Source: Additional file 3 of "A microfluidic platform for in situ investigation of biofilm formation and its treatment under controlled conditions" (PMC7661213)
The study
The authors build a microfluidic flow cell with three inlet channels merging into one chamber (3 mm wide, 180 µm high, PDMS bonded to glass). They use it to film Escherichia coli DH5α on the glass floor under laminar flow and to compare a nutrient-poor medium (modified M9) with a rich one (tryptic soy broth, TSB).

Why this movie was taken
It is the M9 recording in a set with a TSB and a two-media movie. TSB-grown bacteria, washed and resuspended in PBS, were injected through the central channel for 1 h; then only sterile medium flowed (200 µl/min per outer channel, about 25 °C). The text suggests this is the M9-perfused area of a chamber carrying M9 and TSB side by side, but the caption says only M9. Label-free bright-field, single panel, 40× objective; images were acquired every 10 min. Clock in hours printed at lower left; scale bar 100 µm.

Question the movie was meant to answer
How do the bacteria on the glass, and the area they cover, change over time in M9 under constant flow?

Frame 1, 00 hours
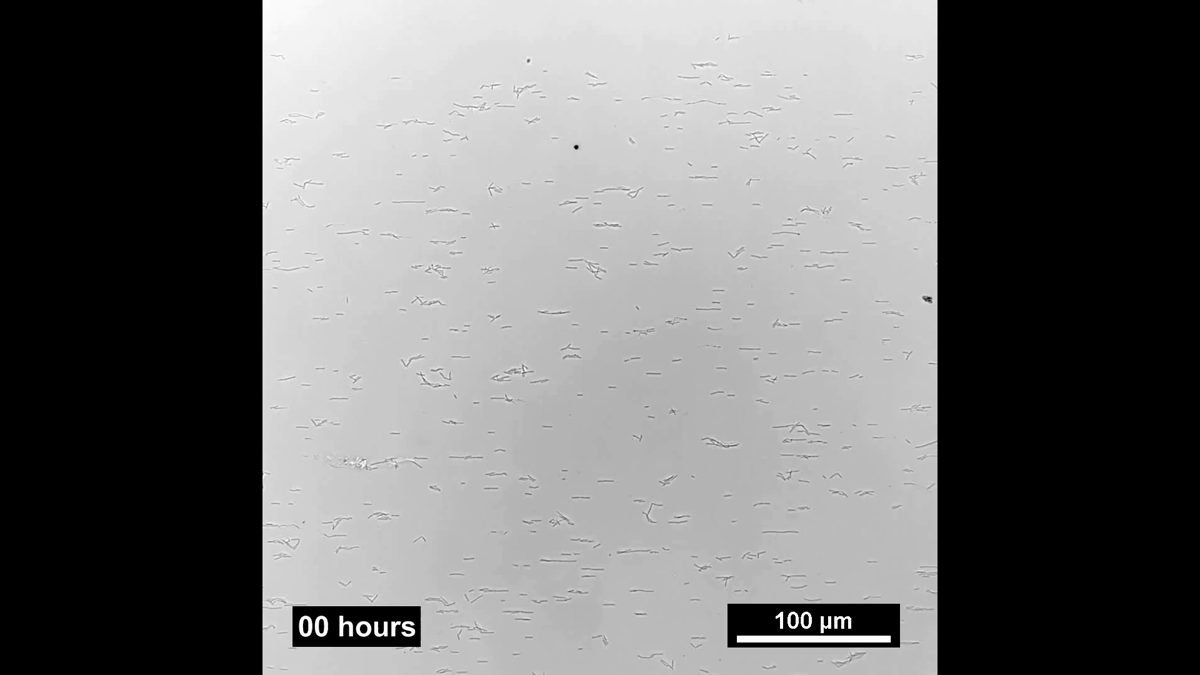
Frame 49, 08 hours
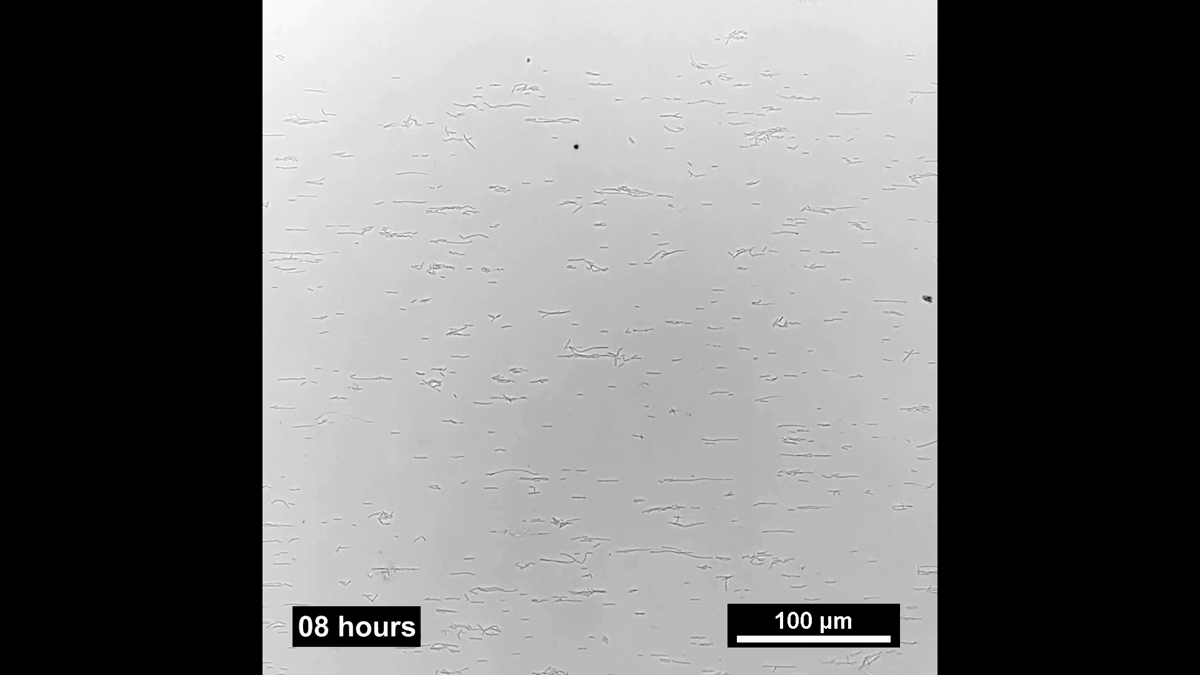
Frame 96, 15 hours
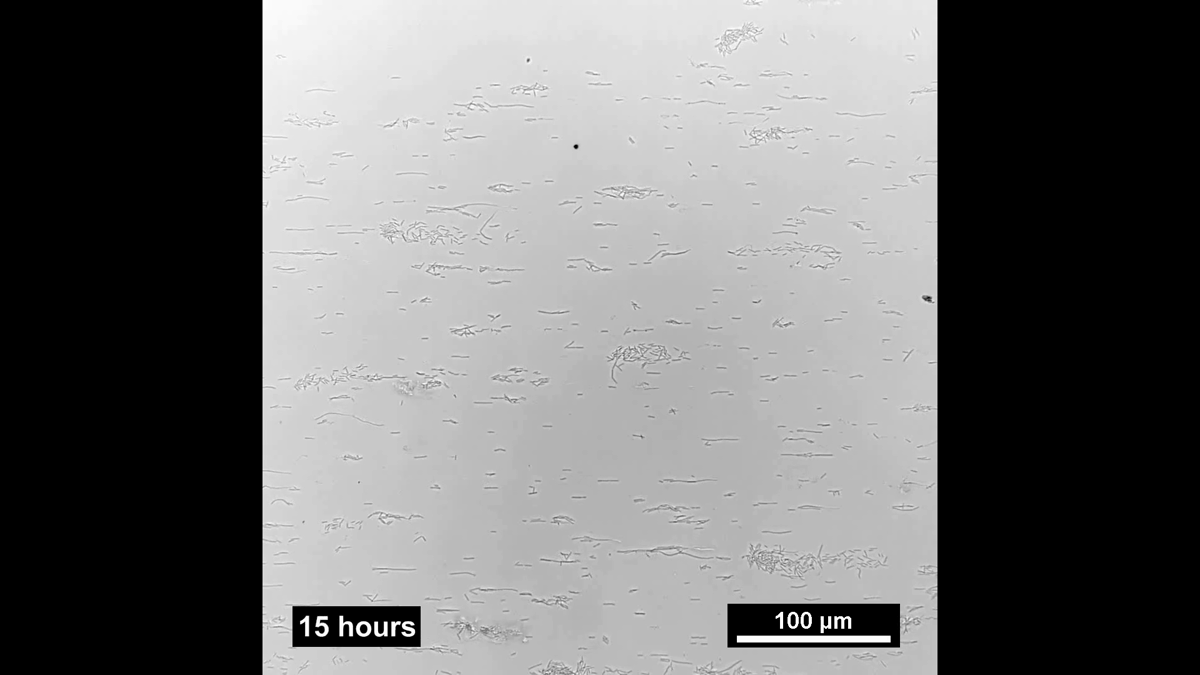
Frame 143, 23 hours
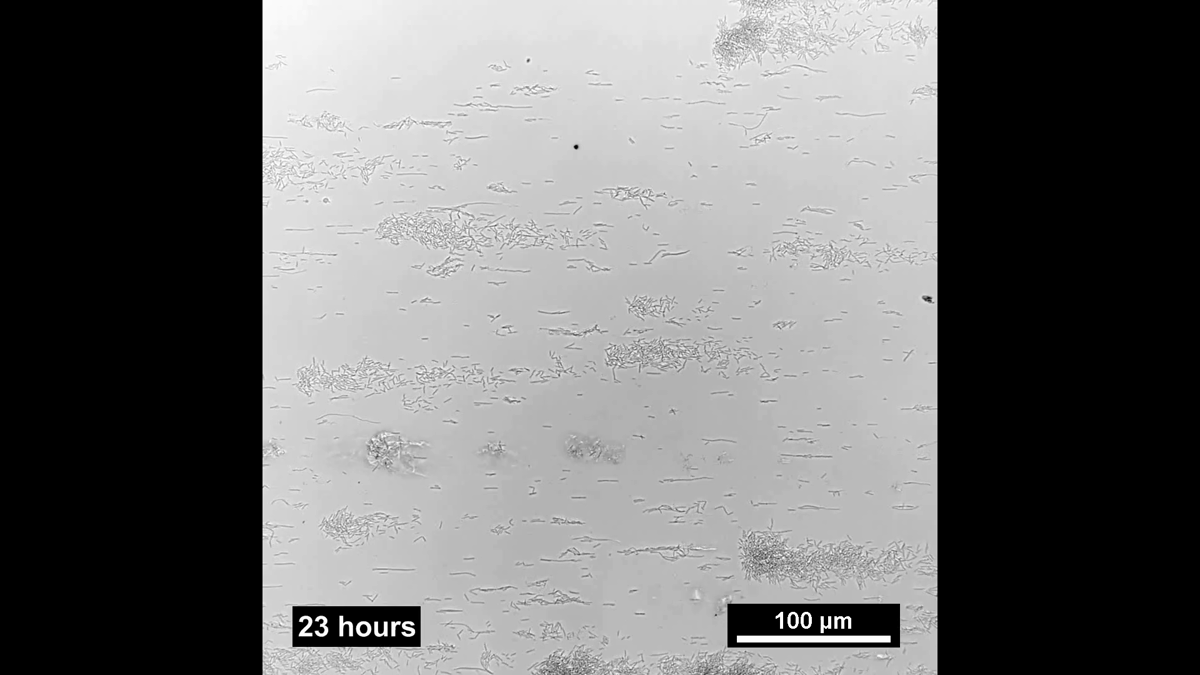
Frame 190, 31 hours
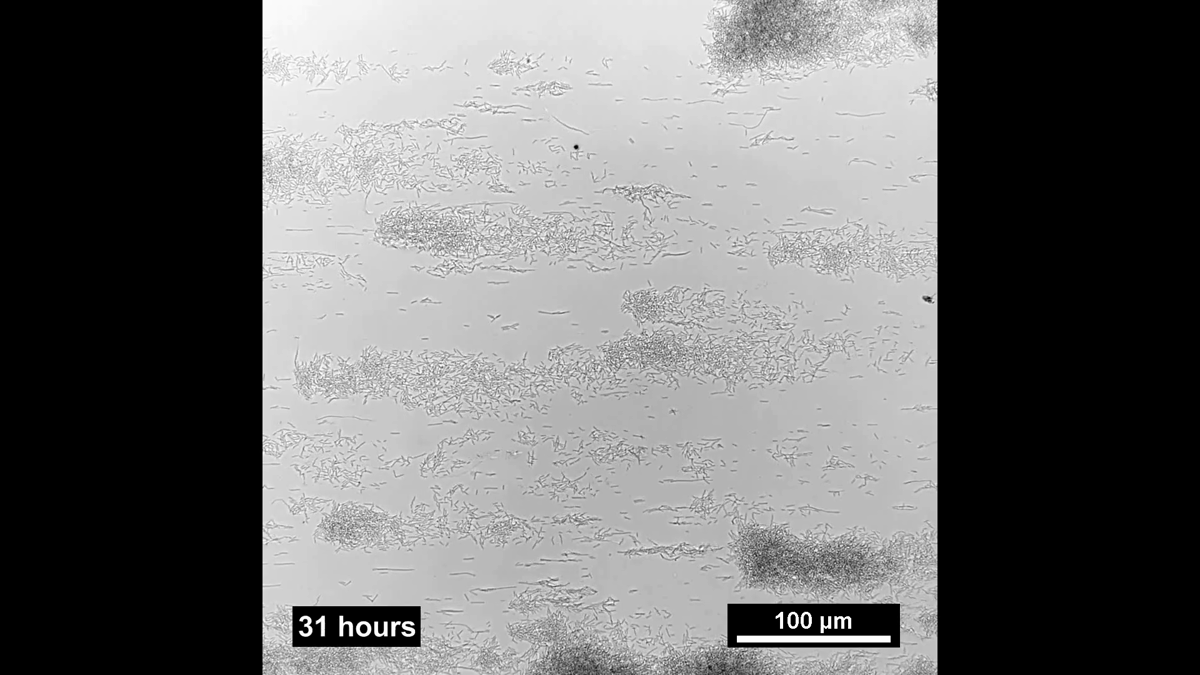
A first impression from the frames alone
Original TSB-grown singles stay attached but arrested, while later arrivals grow on the same glass. Seen: the V-shaped pair and several isolated rods keep their place and form up to about 47 h. From about 34-37 h new rods accumulate in the same lane, and settlers in the recolonised lane become a mat. Medium, flow and glass are then closely matched, so the difference points to cell history. Inference: descendants born in M9 may carry an adapted state that many TSB-grown, PBS-washed founders never reach, or those founders are dead. The arrested cells also resist shear for two days while growing groups detach. The notes report the arrest but do not use late settlers as an in-field control.

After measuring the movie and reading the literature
Many first cells stay unchanged; later ones change
In one movie 81 of 117 lone starting objects were unchanged after about four hours against 4 of 42 that appeared later, but other starting cells grew at once and a few stopped only after growing in the same medium, so earlier diet is not needed to explain it.

What cannot be tested comes first: no dye, medium switch or lineage trace is available, so cause, and whether static cells are dead or dormant, stays open.

In the M9 movie, 81 of 117 isolated objects in frame 1 are unchanged after 24 frames and 72 after 48; of 42 isolated objects that appear after frame 60, 4 are unchanged after 24. Matching for size leaves the contrast intact. With a strict limit on area, 53 of 117 founders and 3 of 42 late objects are static over 48 frames. The V-shaped object holds its outline to frame 230 and is still seen at frame 284. Repeated early frames and sub-pixel drift cannot give this. Changing is not always growing: area rose clearly in 25 of 42 late objects and 36 of 117 founders.

The observation stands; the explanation by cell history is not supported. The 36 growing founders and the chains already present share the TSB culture and PBS wash with the static ones. The rate of change among founders drops from 35/117 to 9/81 to 3/72 per 24 frames, as in a mixture of growers and inert cells. Of 95 objects static for eight hours from frame 73, 26 took their form after frame 8. Enlarged tracing shows about five of these clearly growing or dividing themselves in M9 before stopping; the rest are ambiguous. In the dual-medium movie strictly static founders at 24 frames are equally rare in the TSB half (12/179) and the M9 half (11/177).

Two results go against a simple story. The heavy arrest is not repeated: at 48 frames only 7/177 founders are strictly static in the other M9 area. And a crude slope gives growing founders half the rate of late cells, though a stricter filter does not confirm it (0.34 against 0.44 per h, p = 0.12). A partial lag is therefore possible.

The simplest reading is sampling. A snapshot of founders includes dead, injured and dormant cells; growers move into chains or shed, and inert cells remain. Late settlers probably descend from recently dividing cells.

The source paper shows lone rods persisting in Fig. 4a and says M9 bacteria stayed isolated longer, but pools division and release and gives no inert fraction. Hubert et al. already describe retained non-dividers among dividing E. coli in M9 under flow. What is left as new is duration, shear and a handful of cells that stopped after growing, in one field.

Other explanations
(1) TSB history arrests founders, M9-born cells are adapted: about 12%. For: cohort contrast; possible slower founder growth. Against: 36/117 founders grow early; about 5 cells stop after growing in M9; strictly static founders at 24 frames are as common in the TSB half (12/179) as in the M9 half (11/177) of the dual movie. Not excluded as a partial delay.
(2) Flow-linked non-dividers as in Hubert et al.: about 30% as a contributor. For: growers shed and static cells stay; about 5 cells arrest after growth; shear about 410 per s by the paper's formula (my arithmetic). Against: only 4/42 late settlers unchanged under the same flow; only 7/177 strictly static in the dual M9 half.
(3) Most unchanged founders are dead or damaged by washing: about 50%, compatible with the best explanation. No dye, so untested. Does not explain cells that grew first, unless they died afterwards.
(4) Static-looking mothers that shed each daughter: in the main movie only 3 of 81 have an area range >=1.7-fold, but 28 of 47 in the dual TSB half and 14 of 43 in its M9 half, so the raw 'unchanged' counts there overstate arrest.
(5) Drift, repeats or segmentation: under 3%.

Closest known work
PMC11263347 (Hubert et al. 2024; opened by passages) is nearest: attached E. coli in M9 under flow split into dividers, 10-15% lagged dividers and non-dividers; dividers produce non-dividers; initial cells persist undivided at high shear; non-dividers are inferred to be held by both poles. Same: coexistence of static, retained cells with growing, shedding ones, and arrest among growers. Differs: another strain, M9 pre-culture, shear up to 116 per s, about 6 h. Left as new here: only the duration (22 founders beyond 200 frames, the V to frame 284), higher shear and the founder/late comparison. Abstracts seen in search only, not opened: PMC4299493 (dormant majority after a carbon shift), PMC9884231 (relA-deficient cells lag longer after downshift; DH5alpha is commonly listed as relA1, established knowledge), PMC5738893 (non-growing VBNC cells).

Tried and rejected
First linker joined chains and contacts; replaced by mask-overlap tests. Size bias checked by matching areas. Growth hidden as 'static' tested. The halved founder growth rate weakened under a gradual-growth filter. My first estimate that about half of the 26 late-formed static objects had grown first was cut to about 5 after enlarged tracing, because a static cell may have sat beside a growing partner. A check returned nothing and was rerun as a check. Searches on washing injury and on mother/daughter reseeding gave nothing useful.

